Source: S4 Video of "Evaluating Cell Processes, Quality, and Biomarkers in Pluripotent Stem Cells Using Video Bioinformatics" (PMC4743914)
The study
The authors build software (StemCellQC) that segments human embryonic stem cell colonies in time-lapse phase-contrast videos and measures 24 shape, brightness and movement features. Colonies in plain medium or in sidestream cigarette smoke solution were sorted by experts into healthy, unhealthy and dying groups.

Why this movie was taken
It illustrates the protrusions feature on one representative colony from the healthy group; whether this colony was smoke-treated is not stated. The cells are unlabelled H9 cells on Matrigel in mTeSR medium, filmed with a 10x phase-contrast objective in a BioStation CT incubator microscope. Single panel, grey image. The red outlines are drawn by the software: they mark protrusions, found by subtracting the main body of the colony from its total segmentation. They are not a stain. The study's recordings run about 48 h (410 frames); this file has about 342 distinct frames, so its exact time span is unsure. No clock or scale bar is visible.

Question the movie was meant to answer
Where are protrusions detected on the colony edge, and do their number, shape and extent change over time?

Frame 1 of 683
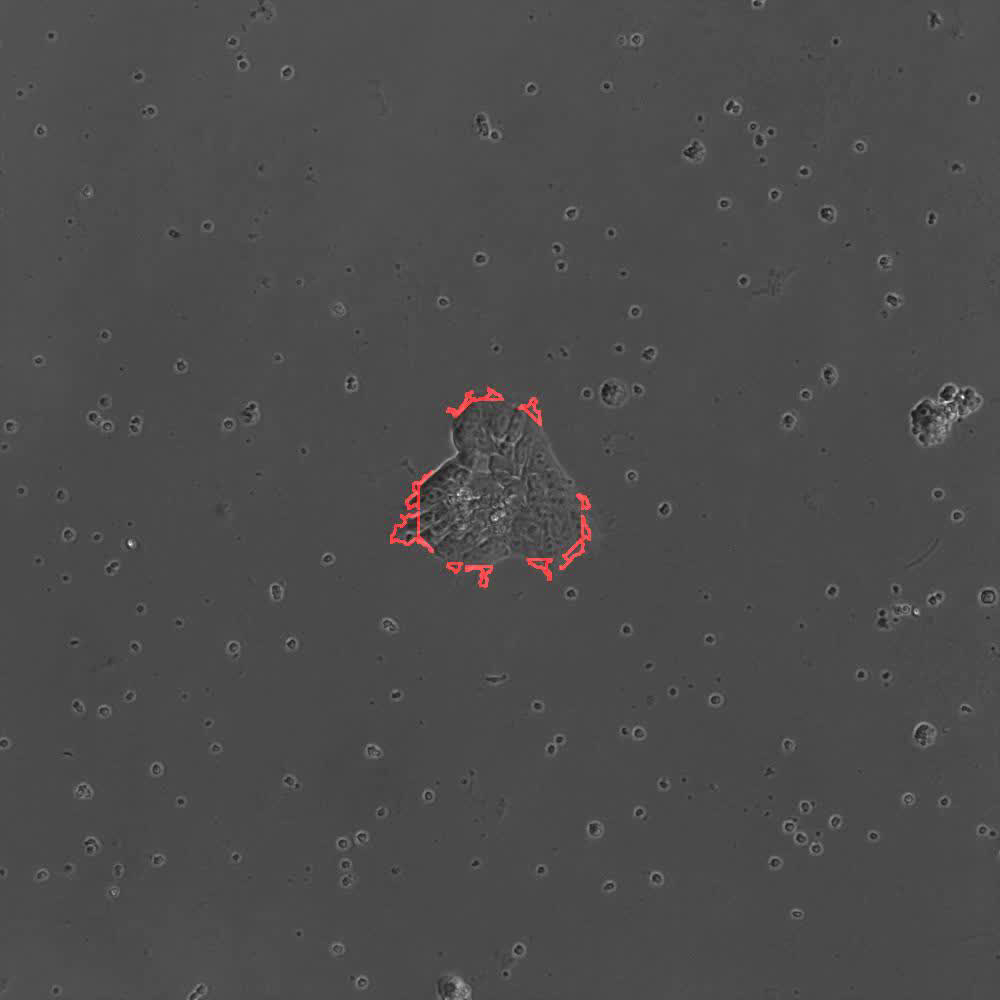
The system is a small colony of human embryonic stem cells, an epithelial-like sheet that survives and moves as a unit. In such colonies E-cadherin junctions couple neighbouring cells and help sustain survival and pluripotency, while integrins grip the laminin-rich Matrigel. Cells at the rim have a free edge, where branched actin polymerisation can push out lamellipodia; new adhesions hold them or myosin contraction pulls them back. The movie asks where this edge activity occurs and how it changes as the colony lives and grows.

The colony is already attached and spread: its cells lie flat, with low contrast and visible boundaries. Refractile bodies near the middle are probably rounded, piled-up or dying cells. Protrusions are detected mainly at the lobe tip and around the broad base, with the largest beside streaked, elongated cells on one flank. The long straight side and the notch below the lobe are mostly free of them; their smooth contours suggest edges under tension, perhaps from actin cables. The straight inner borders of the outlines come from the subtraction, so they do not mark real cell boundaries. The small round bodies scattered around are probably unattached or dying single cells and debris, as dissociated stem cells survive poorly. One frame cannot distinguish extending from retracting protrusions.

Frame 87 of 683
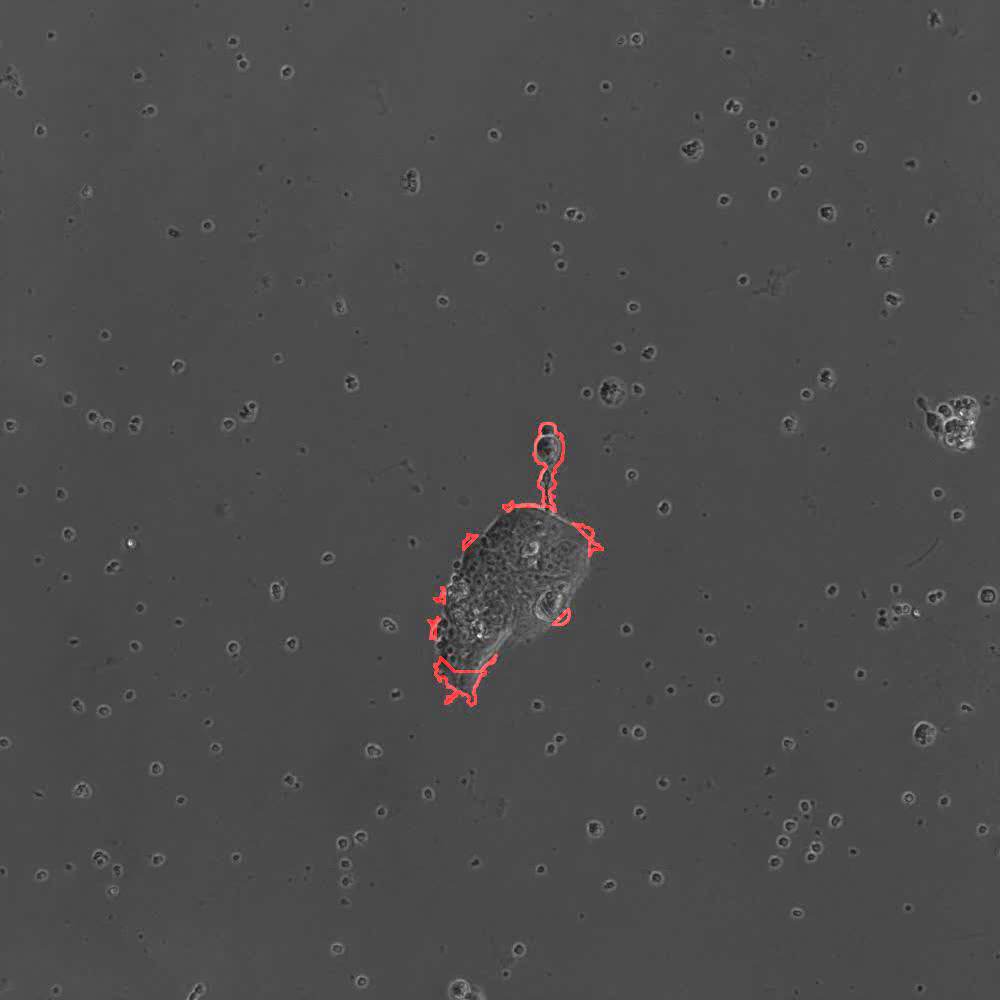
The colony is pulling itself along two opposing poles, then giving one up. Its cells first push the upper lobe into a long tongue, erasing the notch, while the opposite corner also extends. Small protrusions around the base give way to a few at the corners, and the sides between them turn straight or concave. This supports the earlier idea of tensed edges held between adhesions.

The tongue then shortens and the colony pulls into a plump oval, still nearly twice as long as wide, with its mass now shifted toward the opposite pole, where a broad protrusion persists. The colony covers no more ground than at the start, so its cells have been redistributed rather than added. Nearby bodies mostly keep their places, so this is real movement. Probably adhesions at the tongue failed under actomyosin pull while those at the other pole held. The retreating tongue leaves a rounded cell or small cluster on a thin, beaded strand, perhaps a stretched cell process or retraction fibre. The software counts this as a protrusion, but it is a trailing remnant, not outward growth.

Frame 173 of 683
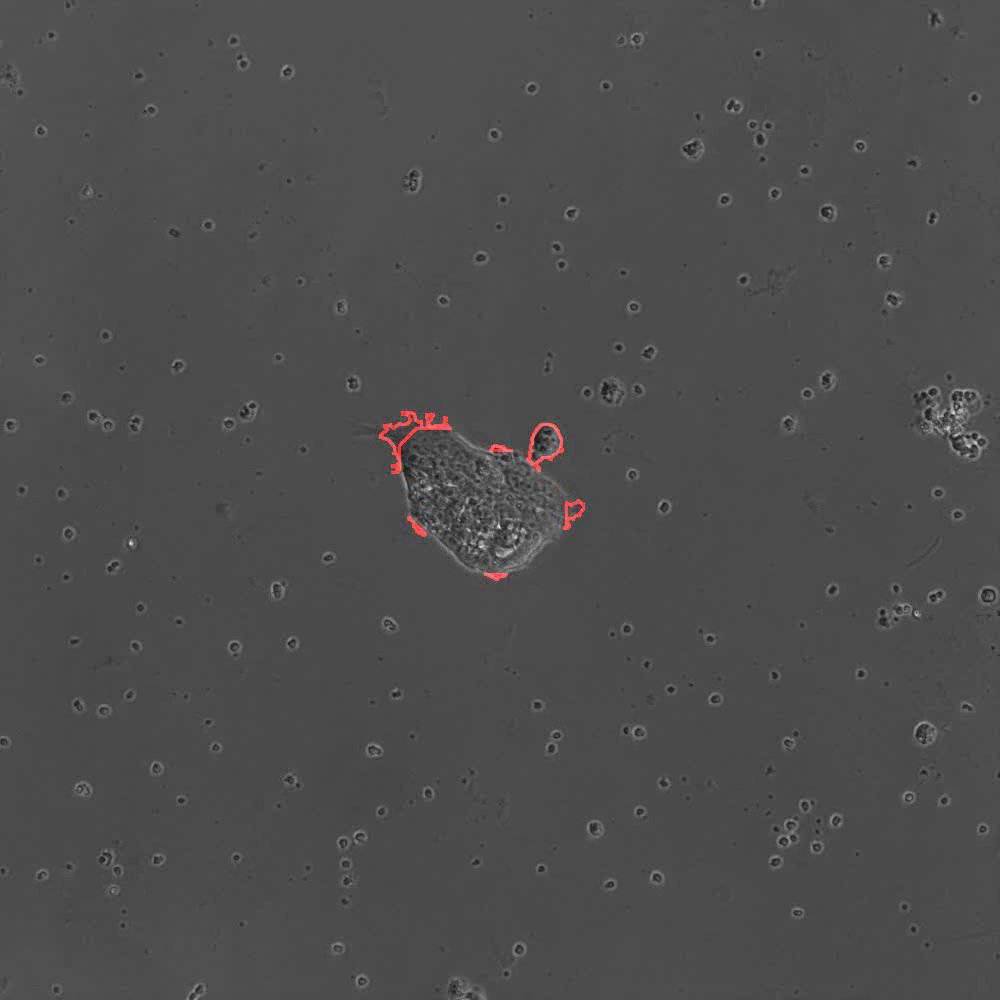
The colony has reversed direction, so the pole I described as holding was only a temporary anchor. The rim beside the abandoned tongue first puts out small, scattered protrusions while the colony rounds up. That side then broadens, the opposite pole narrows to a spike-like tail, and the tail disappears as the whole sheet advances by roughly half its length, mostly late in the interval. It ends with a ragged protrusive corner leading and a smooth, curved rear.

Probably actin-driven protrusion and new adhesions at this corner now out-pull the rear, where adhesions release under myosin tension, while E-cadherin junctions transmit the pull through the sheet. Fine processes reach beyond the marked corner, perhaps filopodia or lamellar ribs, so the outline misses some of the leading edge.

The rounded remnant stays put while its strand disappears and the colony comes up to it. Its later protrusion outline therefore marks contact with a separate body, not outgrowth.

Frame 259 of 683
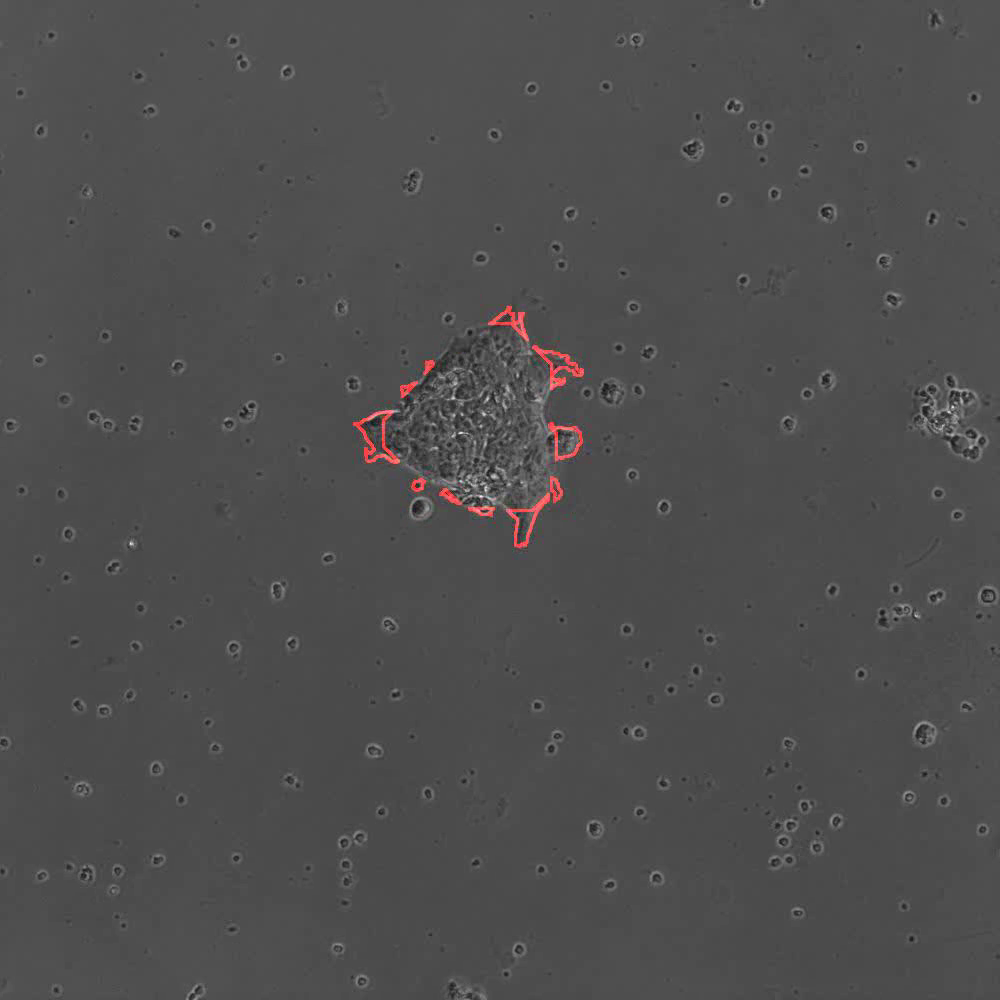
The colony goes from crawling along one axis to pulling in several directions. It first elongates behind its ragged leading corner, and its trailing end comes up. It then rounds, with many small protrusions around the rim, and finally settles into a rough triangle with larger protrusions at the corners and straight or concave sides between. Probably many weak edge extensions compete, and those with firmer adhesions survive while actomyosin tension draws in the rim between them. The sheet still shifts toward the newer apex and now covers over a third more area, its first clear expansion, so spreading contributes as well as migration.

The trailing corner grows a narrow process, gives it up to a broad, flat margin, and then grows another, so this is repeated extension at one corner rather than a single lasting tether.

The old remnant is clear of the colony early on, confirming it was separate. The advancing rim then meets it and partly overlaps it. The body itself stays rounded and granular, so its squat outline marks a cell pressed against the rim, not an extension. On the opposite flank, a rounded cell appears at the rim and stays put as the edge pulls away; whether it is dying, extruded or dividing is unclear.

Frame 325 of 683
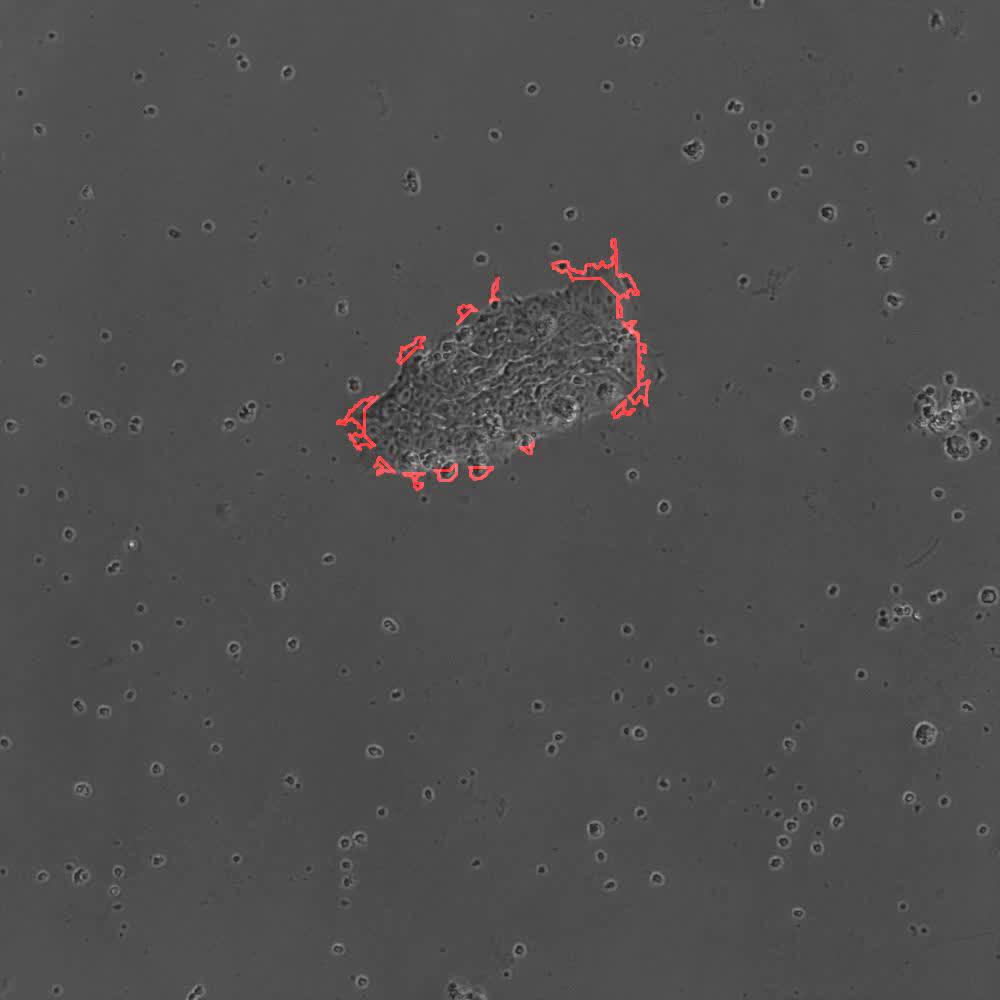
The colony favours one of its competing directions and stretches. The end toward the upper apex advances as a blunt, ragged front with branched, shifting protrusions. The opposite corner fluctuates but holds its ground, probably anchored by adhesions, while the corner with the narrow process withdraws and its side straightens. The triangle becomes an oblong twice as long as wide, and interior streaks now run along its long axis, suggesting that pull transmitted between cells aligns them. The colony also covers over a third more area, mainly through spreading, although division may add cells.

A clump beyond the front is first touched by a protrusion, then met by the rim and finally lies within the colony's outline. It hardly moves, so the sheet flows over or around it.

The old remnant, in contrast, rides inward with the withdrawing rim and ends just inside the edge, still rounded and granular. It has probably become attached to the colony, so a body once left behind is taken back, whether or not it is alive.

The rounded cell I described as staying put is likewise reached by the rim and carried inward. Refractile cells now line that trailing side, so several outlines there mark rounded cells rather than active extensions.

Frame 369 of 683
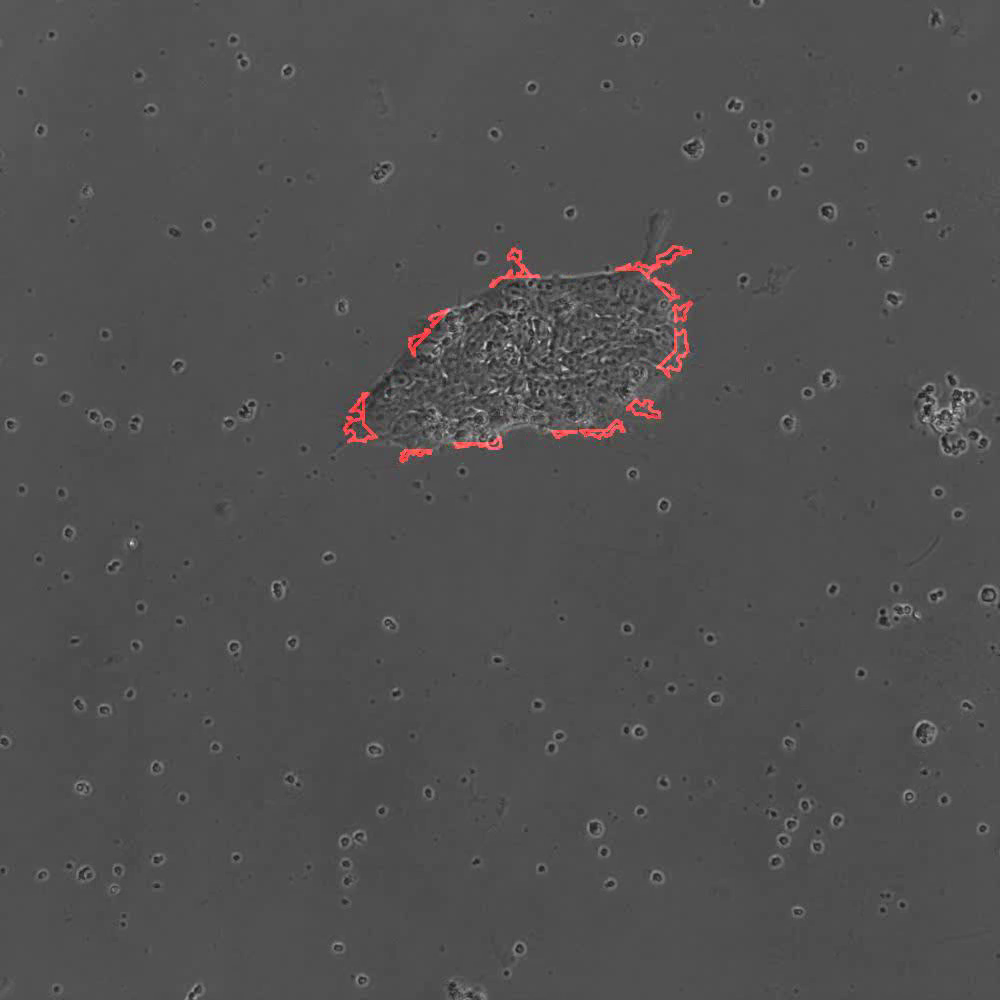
The colony keeps its long axis but repeatedly remakes its front. The ragged extensions at the upper corner first collapse while the adjoining end advances into a tapered tip. The tip later blunts and gives back some ground as both flanks widen, leaving a broad front. Probably new lamellipodia spread the pull across more adhesions after the narrow tip lost its hold.

The opposite end holds its ground but narrows to a tail with a fine process, as expected for a still-anchored rear. Between protrusive corners, the upper rim becomes a straight, smooth edge and the lower rim develops a concavity, supporting actomyosin tension between adhesions.

The thin lamella on the lower side of the front and a long, faint process at its upper corner are only partly outlined or missed. Some outlines along the upper flank instead enclose small round bodies the rim is meeting, so protrusion number both misses real extensions and includes contacts.

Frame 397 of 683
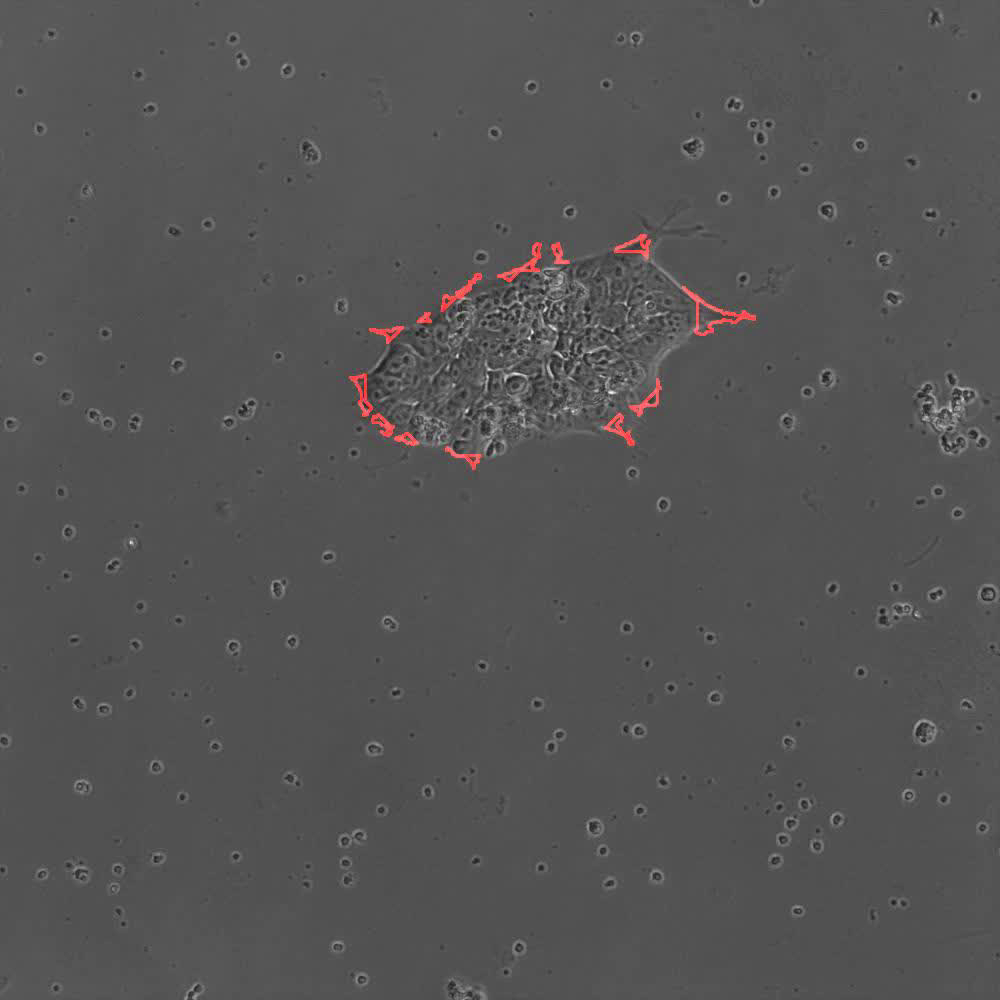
The colony stops behaving as a sheet with a narrow anchored tail: the tail fills out into a broad, blunt end while the front divides its pull among several corners. Many small protrusions ring the rim as the upper edge bulges outward. Later the front's corners sharpen, with straight or scalloped edges between them, and its middle corner rapidly extends a long spike. The corners are added to the scattered protrusions rather than replacing them, since outlines become slightly more numerous. Taut edges between the corners fit adhesions holding points while actomyosin draws in the rim.

The faint process at the upper front corner thins, nearly disappears, then regrows and branches into a fan, suggesting repeated probing of the matrix without the sheet following. The software outlines it only on and off, missing it in neighbouring frames where it is plainly present, so apparent losses are partly failures of detection and its extent is underestimated.

Interior cells look more rounded and sharply bordered, with bright gaps or ridges between them. They are probably thickening or crowding; division or altered junctions could also contribute.

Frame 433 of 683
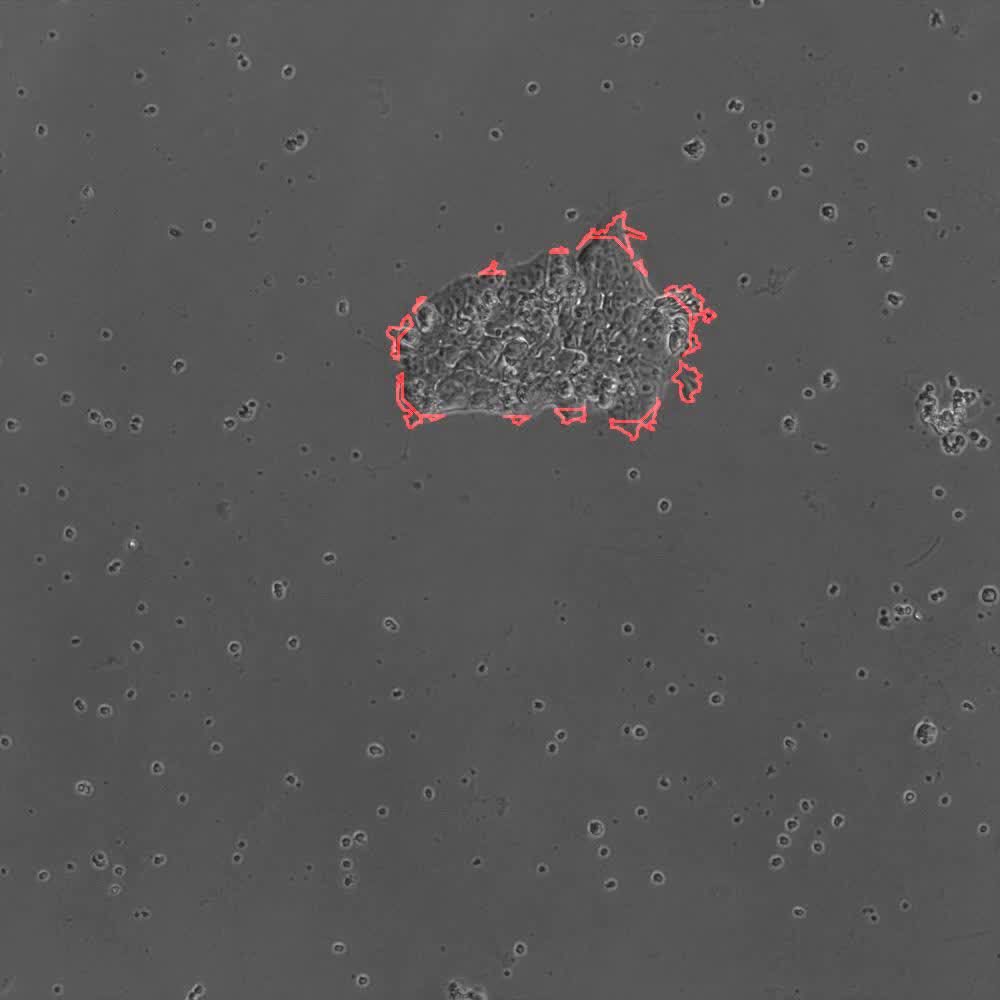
The colony gives up its front spike, pulls in, and then starts a new outgrowth from its upper rim. The spike soon vanishes and the sheet becomes a compact block ringed by small protrusions, while the rear and lower flank move inward. Fine processes left beyond the lower rear corner are probably retraction fibres. The lower rim ends nearly straight between two protrusive corners, again fitting actomyosin tension between adhesions.

In the second half, the upper rim near the former fan pushes out a broad lobe with branched protrusions at its tip. Cells move into it, so this is sheet advance rather than probing alone, and the side facing the old front becomes concave.

Beside that concavity, refractile, rounded cells appear at the old front and bulge outward. They may be dying with membrane blebs, being extruded, or rounding to divide; their ragged outlines therefore do not prove lamellipodial extension. Similar rounded cells line the rear, so protrusion extent here again mixes crawling edge with rounded cells.

